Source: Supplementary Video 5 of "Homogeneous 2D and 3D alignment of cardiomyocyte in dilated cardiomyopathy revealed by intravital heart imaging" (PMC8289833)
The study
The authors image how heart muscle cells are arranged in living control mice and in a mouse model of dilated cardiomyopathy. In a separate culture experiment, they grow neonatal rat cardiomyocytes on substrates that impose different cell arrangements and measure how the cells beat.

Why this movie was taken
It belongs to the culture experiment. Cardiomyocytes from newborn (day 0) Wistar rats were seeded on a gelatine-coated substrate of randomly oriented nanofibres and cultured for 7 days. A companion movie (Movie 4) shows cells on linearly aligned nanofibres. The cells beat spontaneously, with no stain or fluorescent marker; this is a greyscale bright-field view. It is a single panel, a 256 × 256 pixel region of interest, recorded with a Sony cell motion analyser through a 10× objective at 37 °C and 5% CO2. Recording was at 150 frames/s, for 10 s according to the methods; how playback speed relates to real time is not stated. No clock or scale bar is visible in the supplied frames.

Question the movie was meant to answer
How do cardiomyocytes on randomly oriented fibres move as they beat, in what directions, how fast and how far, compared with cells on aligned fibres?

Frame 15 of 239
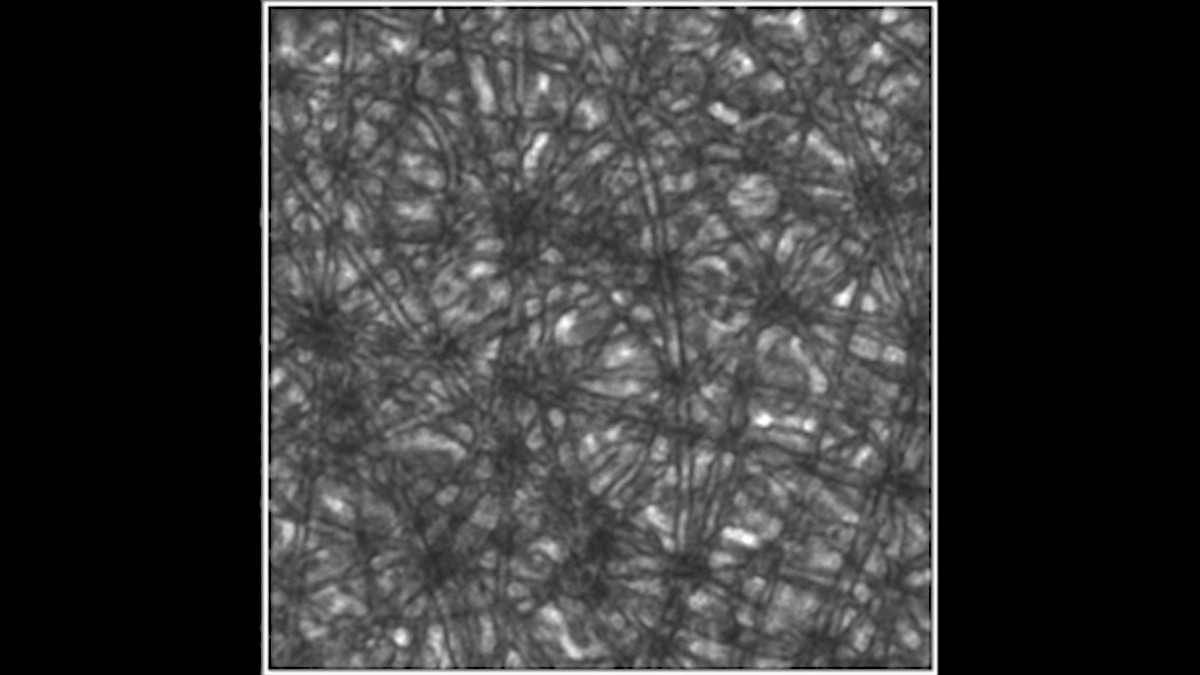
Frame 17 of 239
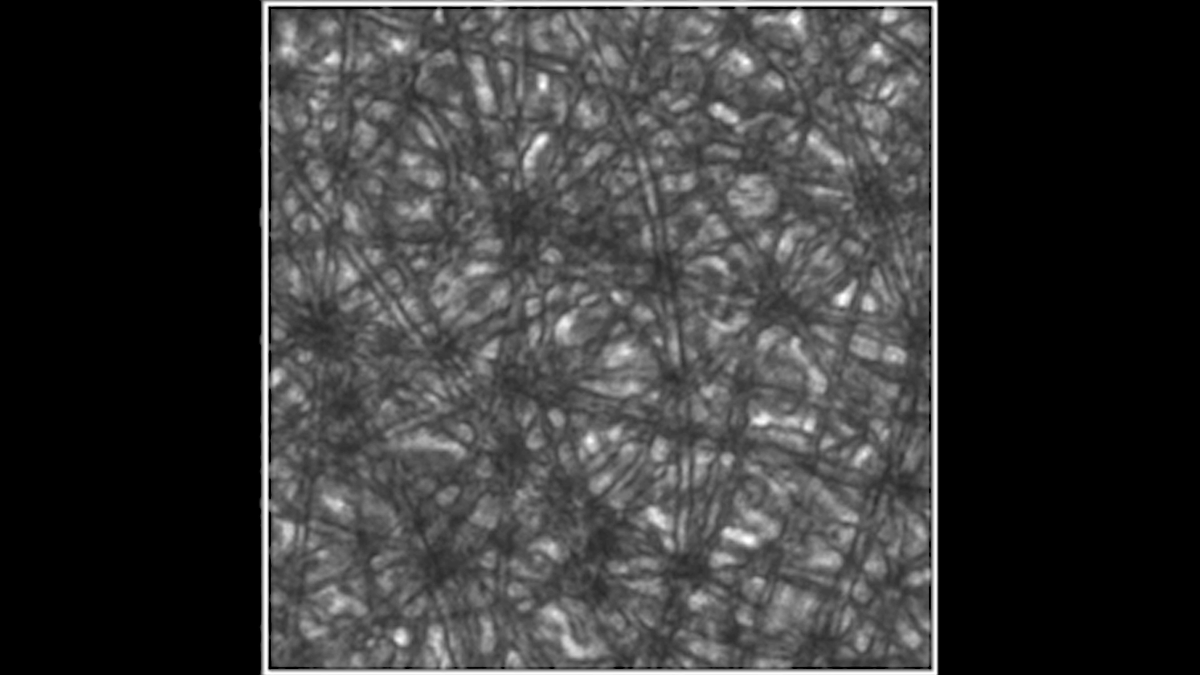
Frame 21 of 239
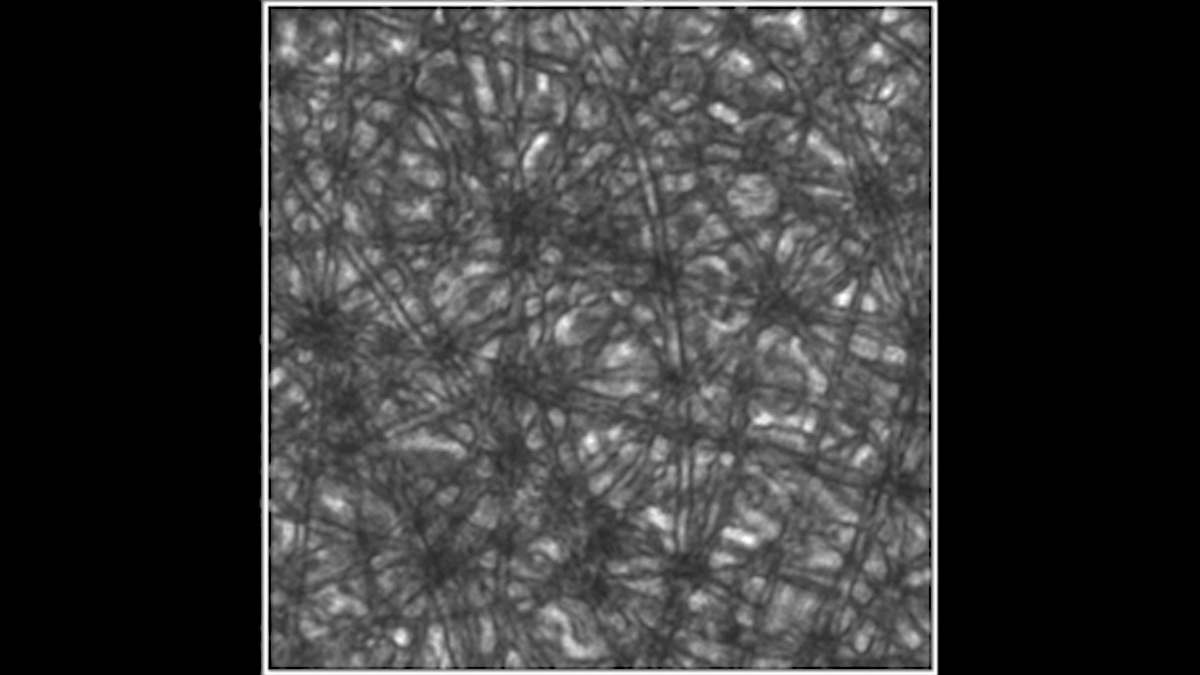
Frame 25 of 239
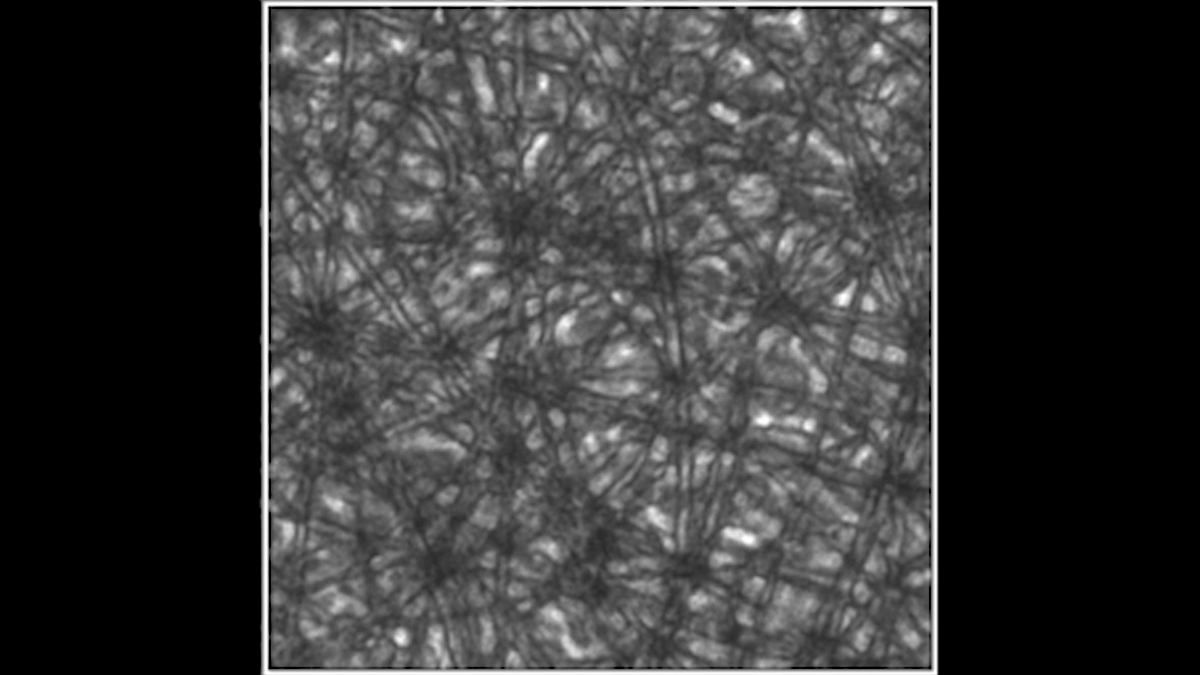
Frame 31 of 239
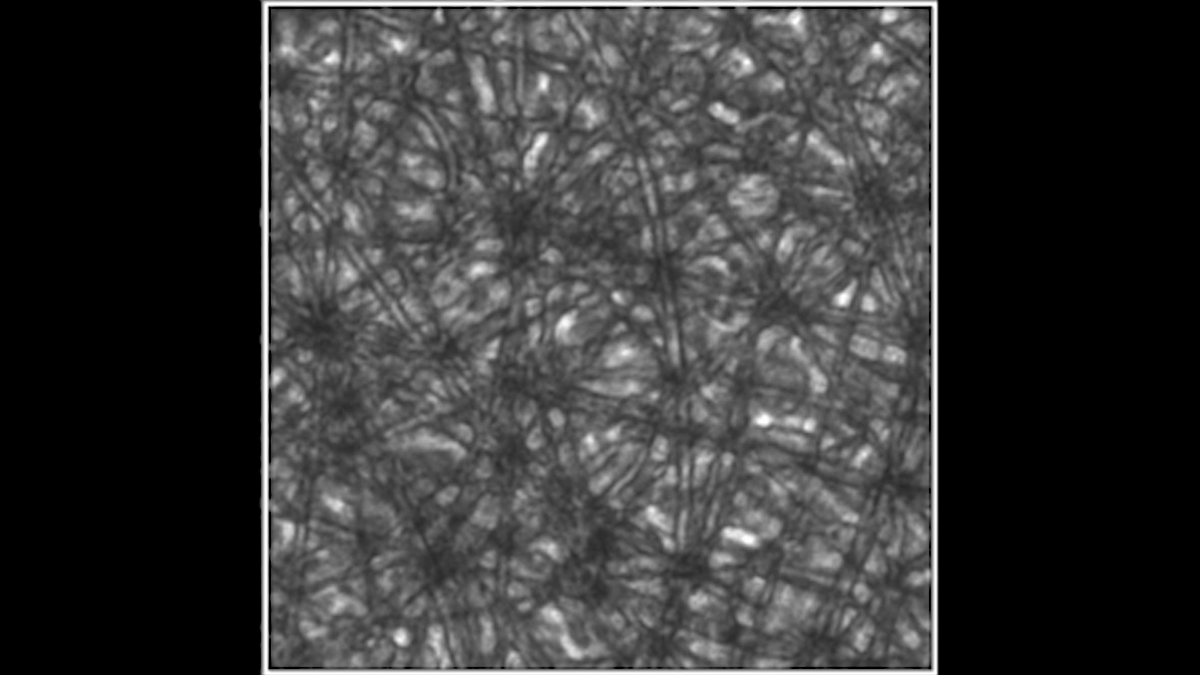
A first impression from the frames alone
Part of the contraction may go out of the plane of the dish. Seen: at peak the rounded body dims and loses its compact shape, the streaks in the oval body are redrawn and the curved strand becomes less continuous, while their surroundings and the long straight strands hardly shift. All reverse at rest. Average in-plane shift is only about 0.1% of field width, about a quarter of a pixel in a 256-pixel region, so the change in appearance is large for the travel. Established: bright-field contrast is sensitive to thickness and focal height, and a cell shortening at constant volume must thicken. Inference: where in-plane pulls oppose each other, shortening may be spent on thickening or lifting. An in-plane motion measure would then understate contraction on random fibres and could turn brightness changes into false vectors pointing all ways.

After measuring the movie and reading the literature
Random-fibre heart cells change appearance more than they slide
In one film of heart cells beating on a random fibre mat, most of the change in the picture could not be explained by sideways sliding, while in one film on aligned fibres most of it could; whether the cells thicken, tilt or shuffle internally was not measured.

The test that would settle this, cell height during the beat, cannot be run: the movie has one focal plane, and the nearest substitute, a defocus-like model, fitted weakly. What stands is narrower. In one random-fibre field, over 3 of 3 beats, sideways sliding accounts for a minority of the change in the picture.

Two of the three structures named by the first reader behave as described. The rounded body loses more than a quarter of its contrast, and a 0.7 µm shift explains only 35-38% of that change; the oval body's streaks are redrawn while its best shift, under 0.2 µm, explains 4-6%. The curved strand changes no more than a neighbouring straight pair. A quiet area and resting frames are still, and beats repeat with r 0.98-0.99, so this is not noise or a stage jump.

Optical flow explains 16% of the peak change here and 64% in the one aligned field, with synthetic sliding recovered above 90% in both, a favourable control. Small travel is only part of the reason: at equal travel the aligned cells show 48% explained and about one twelfth of the change. No larger shift is hidden in 221 blocks. The change is nearly directionless down to 10 µm, below simulated sliding of one to three layers or converging cells.

The cause is open. Contrast in transmitted light depends on thickness and focus, and shortening cells must thicken (established), so out-of-plane change is my best guess, at about 45%. Several results go against it. Laplacian and contrast terms add little; their coefficients are larger on aligned fibres; a simulated Laplacian change is more directional than the data; residuals relative to local contrast differ only modestly, 0.128 against 0.100; and the rounded body's lost light is mostly not regained nearby. Micromotion varying within about 1 µm fits the lack of direction equally well. That opposed pulls divert shortening upward is untested, and nothing shows more thickening on random than on aligned fibres. An effect on the Sony tracker is inferred.

The source paper reports slower, shorter, multidirectional motion on random fibres; Figs 4 and 5, the passages read and the supplement text do not consider out-of-plane change. The nearest paper opened, PMC6189938, recorded vertical beating by AFM in one cell on each fibre pattern; the hazard of 2D tracking is stated for clusters in PMC10643565. What remains new is the share of the visible beat that in-plane tracking captures in these two fields: a useful caution, not evidence of a new mechanism.

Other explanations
1. Disordered in-plane micromotion varying within about 1 µm (organelles, sarcomeres, overlapping cells). FOR: 0.9 µm simulated flow gives directionality 0.23-0.26, like the data (0.237); affine terms raise explained variance to 0.31; the finest flow window reaches 36.5%. AGAINST: smoother flows, 1-3 layers and converging cells are more directional. Likelihood 35%; not excluded.
2. Cells sliding behind or over a stationary mesh. FOR: straight strands stay in place while pixels around them change (r 0.96); three-layer simulation (0.314 +- 0.033 at 17 µm) comes nearest the data. AGAINST: still above 0.235. Likelihood 16%, more as a contributor.
3. Compression, stage or focus jump, tracker failure. AGAINST: null mean-square change 0.31 against 109; beats repeat at 0.98-0.99; a quiet area is still; one bottom rod in the same movie shifts 0.54 µm with about 50% explained. Likelihood 4%.

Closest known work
Nearest: PMC6189938 (opened): AFM vertical deflection of one cardiomyocyte in sheets on aligned and on random PVDF nanofibres, stable on aligned and varying on random. Same: vertical movement during beats on both patterns. Differs: no in-plane measurement. Left as new: how much of the bright-field beat in-plane tracking accounts for on each mat.
PMC10643565 (opened in part): multifocal 3D imaging of cardiomyocyte clusters; calls 2D measurement of 3D contraction ill-posed. Same caution, different preparation.
PMC11157657 (opened in part): about 40 nm vertical membrane displacement by beating iPSC cardiomyocytes; no alignment comparison.
PMC5805275 (opened in part): pixel-change measure correlating with optical flow in monolayers (R2 0.803), which goes against a general dissociation.
PMC6895104 and PMC4490343 (keyword searches only): displacement tracking; no passage found on out-of-plane loss.
Not opened, search entries only: PMC7511828 (iPSC motion vectors); PMC7538907 and PMC3762859 (3D traction methods).

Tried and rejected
Global focus or stage jump (quiet area still). Large missed shifts (block search). Small travel as the whole reason (matched frames), although it is part of it: aligned explained share falls from 64% to 48%. One to three sliding layers and converging cells. Laplacian and contrast models: weak, against a simple defocus reading. Redistribution of light by the rounded body: withdrawn. SVD: both movies nearly rank one (0.93, 0.95), not informative. A first flow run gave no output.

